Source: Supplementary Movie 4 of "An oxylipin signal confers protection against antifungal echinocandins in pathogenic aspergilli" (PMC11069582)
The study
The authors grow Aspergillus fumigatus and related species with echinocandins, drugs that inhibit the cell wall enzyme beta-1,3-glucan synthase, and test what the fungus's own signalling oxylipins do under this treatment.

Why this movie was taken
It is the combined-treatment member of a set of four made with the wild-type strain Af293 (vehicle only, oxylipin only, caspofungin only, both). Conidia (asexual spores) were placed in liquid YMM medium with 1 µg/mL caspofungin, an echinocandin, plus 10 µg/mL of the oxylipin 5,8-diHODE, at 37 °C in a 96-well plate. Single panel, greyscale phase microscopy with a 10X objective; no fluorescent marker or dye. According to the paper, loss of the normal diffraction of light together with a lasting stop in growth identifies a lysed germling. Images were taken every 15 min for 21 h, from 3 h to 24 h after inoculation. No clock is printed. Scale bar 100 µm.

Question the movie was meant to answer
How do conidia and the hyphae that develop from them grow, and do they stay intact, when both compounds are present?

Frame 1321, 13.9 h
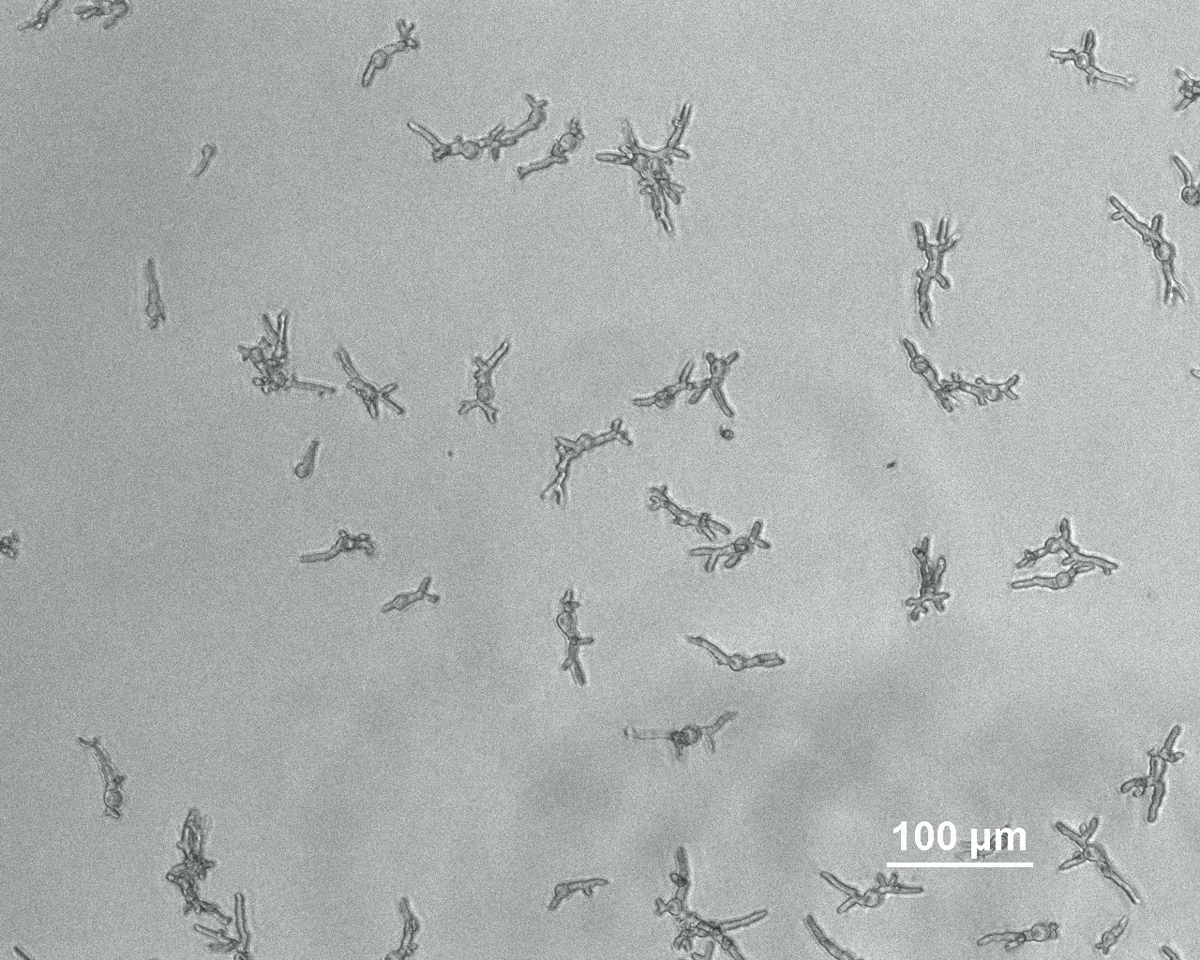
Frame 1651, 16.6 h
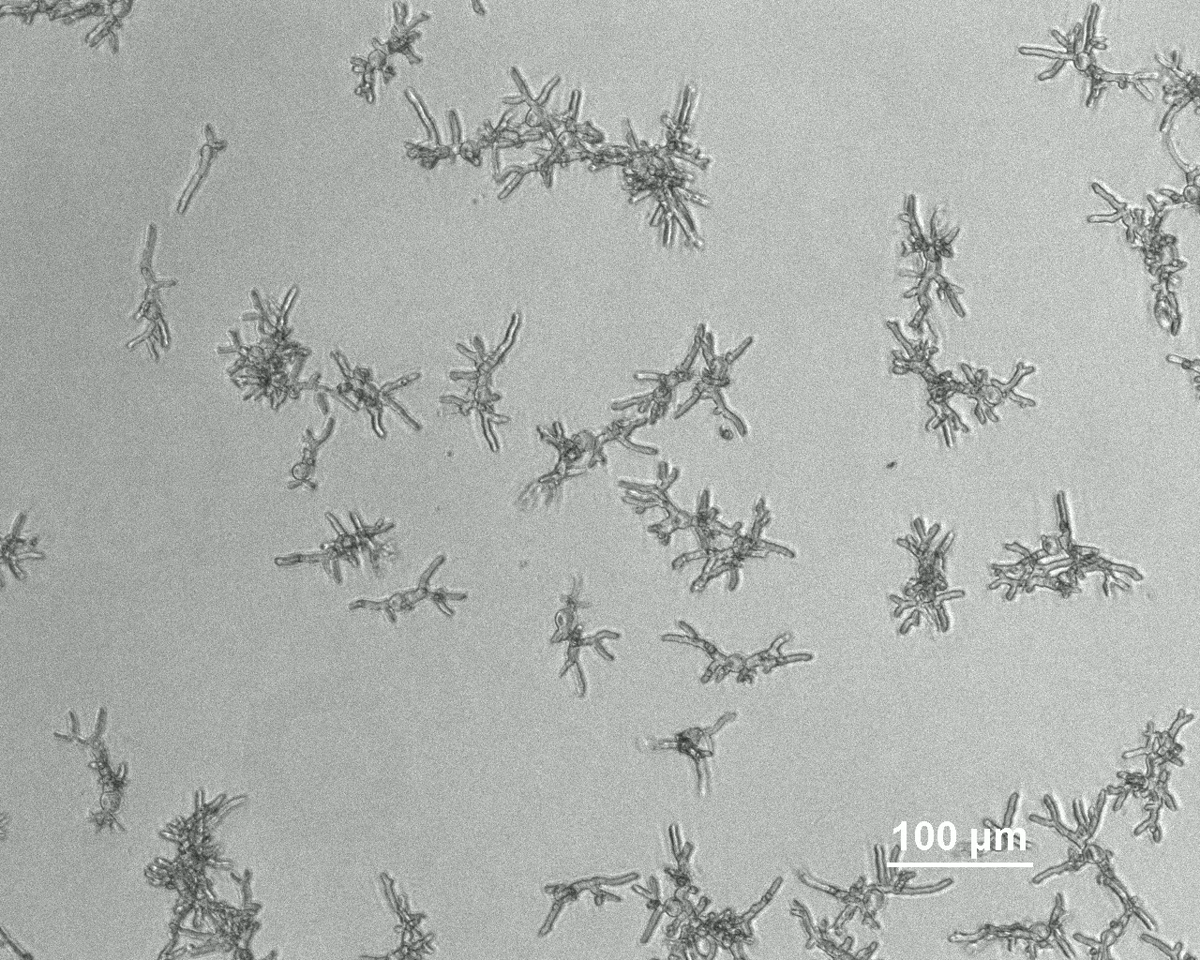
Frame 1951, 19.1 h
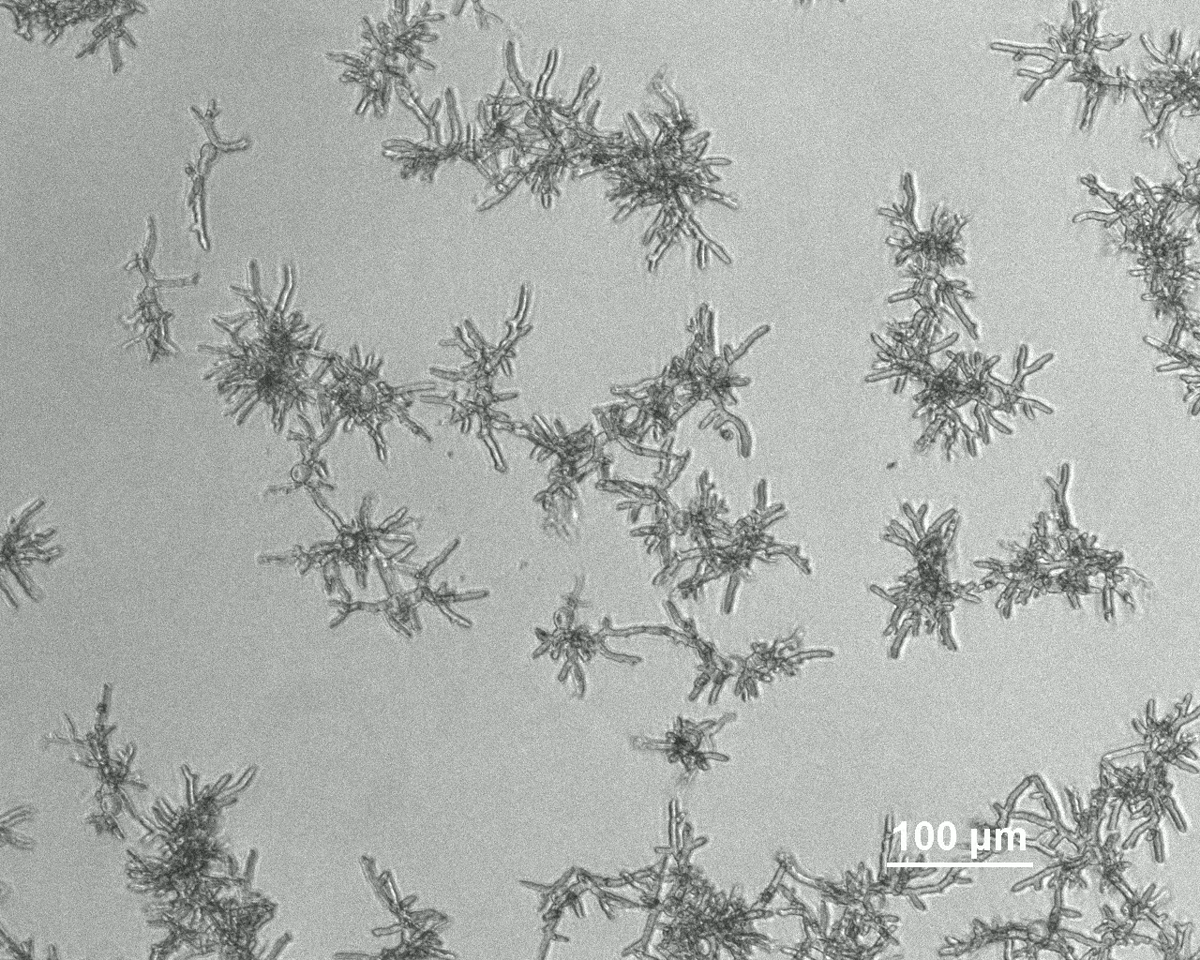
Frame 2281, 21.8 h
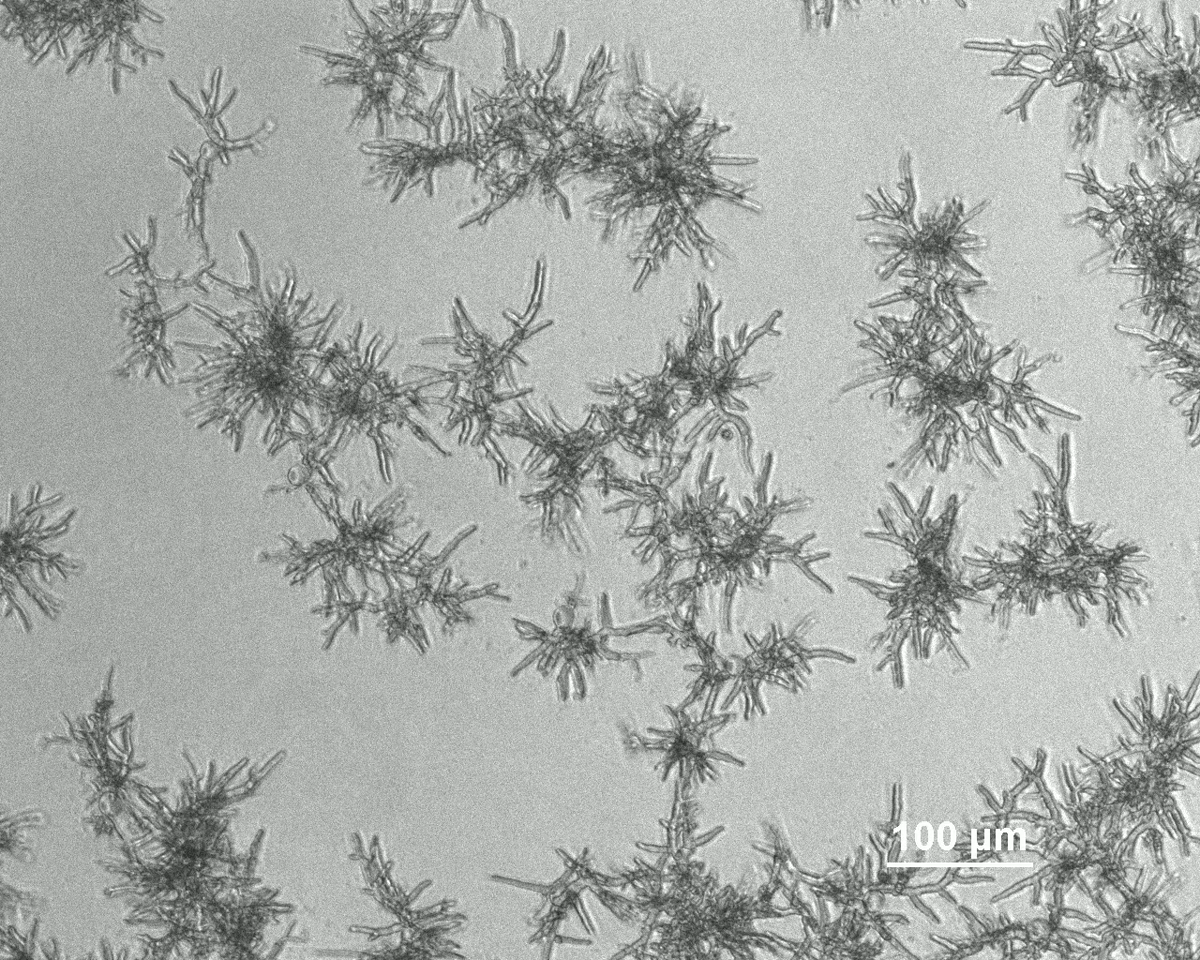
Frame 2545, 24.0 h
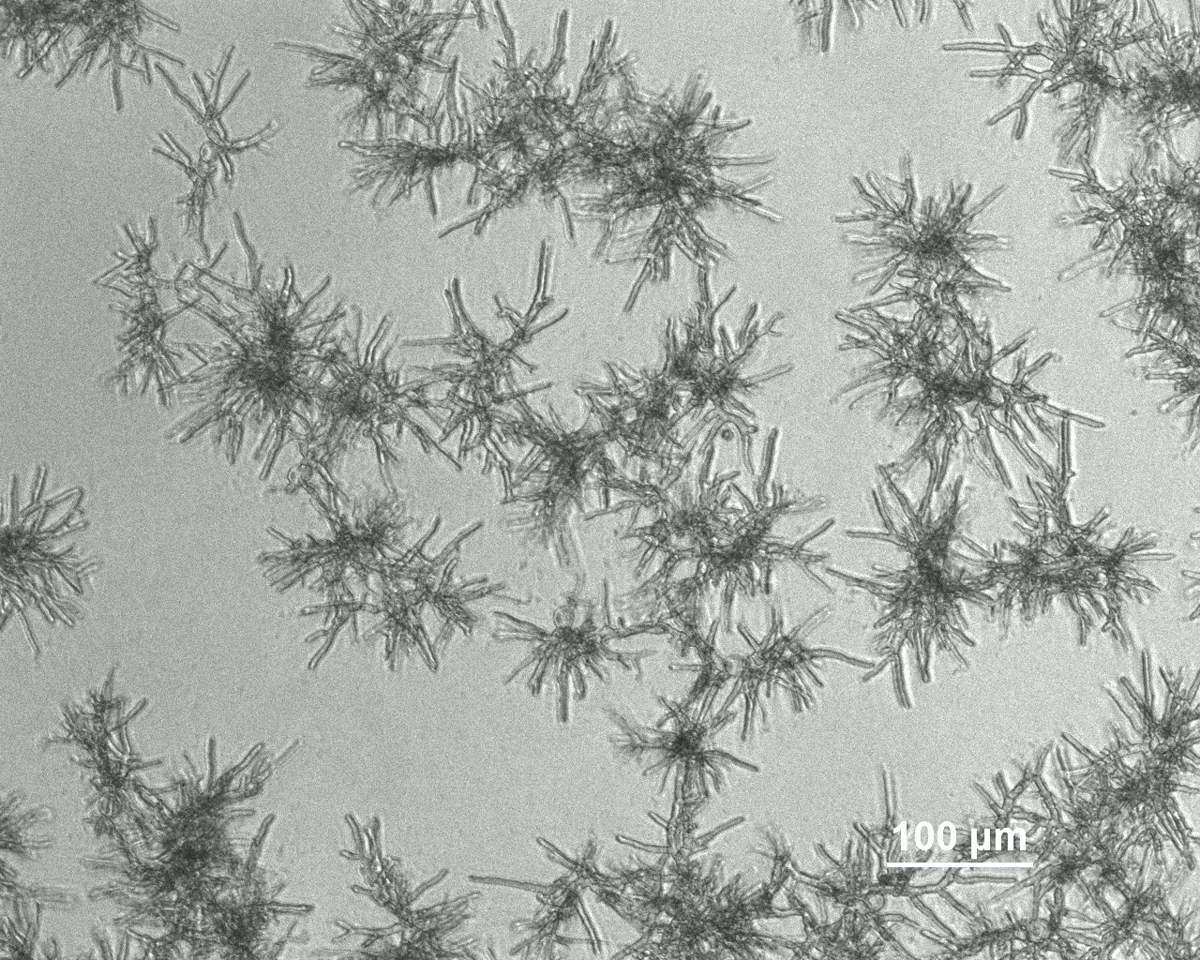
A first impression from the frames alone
A germling stripped of both arms regrows from its spore end as a compact star, then a colony. Seen: both arms turn to pale outlines by 13.9 h, yet the spore end keeps contrast, carries short new branches by about 16 h, is a compact star by 19.1 h and a spreading colony by 24 h. The ghost arms are not seen to refill. Recovery needs a sealed boundary between emptied arms and the spore compartment and a polarity reset there. Established knowledge: filamentous ascomycetes plug injured septal pores, and caspofungin-lysed A. fumigatus hyphae can regrow behind or inside the dead segment. The survivor branches very densely, so damage may itself trigger branching. No septum is resolved at 10X.

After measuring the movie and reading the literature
Drug-burst fungal seedlings regrow from surviving parts
Two young moulds that lost some arms under an antifungal drug grew on from a part beside or below the spore that had stayed intact, and in one of them the dead arms seem to refill; this is a known way of surviving the drug.

What could not be tested comes first. There is no viability dye, no septum is resolved at 10X, and no arm was cut without drug. Lysis, septal plugging and damage-induced branching are therefore inferred or untested.

The arm losses are real in the first germling. Its left arm pales between 13.40 and 13.65 h, and its right arm with a side branch 15 min later; contrast falls by about a third or more in one interval while background is steady. It was not stripped to the spore, however. A third branch at the base of the left arm predates the loss; base and branch stay dark, the branch lengthens, and the buds of the star come from that base. In the second germling two lower arms pale at 14.9 h, one with only a small measured drop, and the star comes from the segment below the spore. So 2 of 2 named germlings regrow from a part that never paled; both were picked because they recover.

'Ghosts do not refill' fails for the second germling. A front runs from base to tip of one arm between 15.4 and 20.5 h, staying near the old outline, and the other darkens and emerges. This is 2 of 5 paled arms measured here. One of the other three clearly stays empty and two are overlaid or unclear, and none of five arms in the drug-only movie shows a clean confined front. Intrahyphal growth is thus the likeliest reading of one germling (0.6), with resuscitation or an overlying branch as rivals.

Dense branching does not need injury: compactness of 0.57 and 0.56 at 16.1 h lies within 0.37-0.65 for five germlings without evident arm loss. Two damaged cases cannot exclude a small effect.

Regrowth after partial loss appears in 3 of 3 other caspofungin movies: 5 of 8, 4 of 7 and 3 of 5 hand-picked positions. Some germlings stay dead, including two in the CEA10 combined movie. None was seen in 2 of 2 drug-free movies before crowding. The automatic detector fired most in the vehicle and gives no count.

The paper states the principle, but neither its text nor the figures viewed (1, 2, 6) follow such a germling. Live imaging already reports branching behind lysed compartments, intrahyphal growth and resuscitation, and a review draws the first two. What is left is a modest reminder: a germling scored as surviving may be partly lysed.

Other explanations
1. Resuscitation of the same lysed compartment in B (contrast and width regained, no separate inner tip resolved): 0.25; fits the fork best. 
2. Branch lying over or under B's ghosts: 0.15; the band staying near the outline speaks against it, but 10X cannot exclude it. 
3. Damage itself triggers hyperbranching: 0.1; A and B lie within the undamaged range, n = 2, low power; the test (ablation without drug) cannot be run here. 
4. Regrowth comes from a neighbour: 0.03; stars arise hours before contact. 
5. Defocus or background clouds cause the paling: 0.03 for A, 0.1 for B's lower right arm, whose measured drop is small. 
6. Polarity reset at the spore: 0.15; in A the surviving branch predates the loss.

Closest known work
Nearest: PMC12884456 (passages opened), live imaging of A. fumigatus under caspofungin: apical and subapical lysis, branching behind lysed compartments, intrahyphal growth, one retrograde case into the spore compartment, resuscitation in 33 of 81 lysed tips; aseptate germlings did not recover. Same: survivor part, regrowth, refilling. Differs: pre-grown hyphae, perfusion, no oxylipin. Left as new: only the setting (germlings losing several arms, with oxylipin). 
PMC5872308 (passages opened): review figure with hyperbranching, lysed compartments and regenerative intrahyphal growth, citing Moreno-Velasquez 2017 (PMC5610538, tried, not open). 
PMC3334906 (passages opened): lysed tips did not regrow; colonies recover from less damaged cells. 
PMC13321839 (passages opened): ZfpA, chitin and tip lysis; no partial-recovery case found. 
PMC4576100 (found, not opened): chitin-rich microcolonies.

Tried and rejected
Automatic contrast-drop counter: 212 events in the vehicle against 100 here; all six vehicle events viewed were growing tips, branches or overlays, so no lysis count is given. Compactness as evidence of damage-induced branching: no separation. Refilling front in Movie 3: 0 of 5 clean; one ghost widens from about 5-6 to 15 px, i.e. overlying branches, and one arm's contrast loss coincides with sideways tilt. A's right ghost as intrahyphal growth: overlay likelier. Neighbour as source: rejected. One first run of the transverse test returned nothing and was repeated as a check.

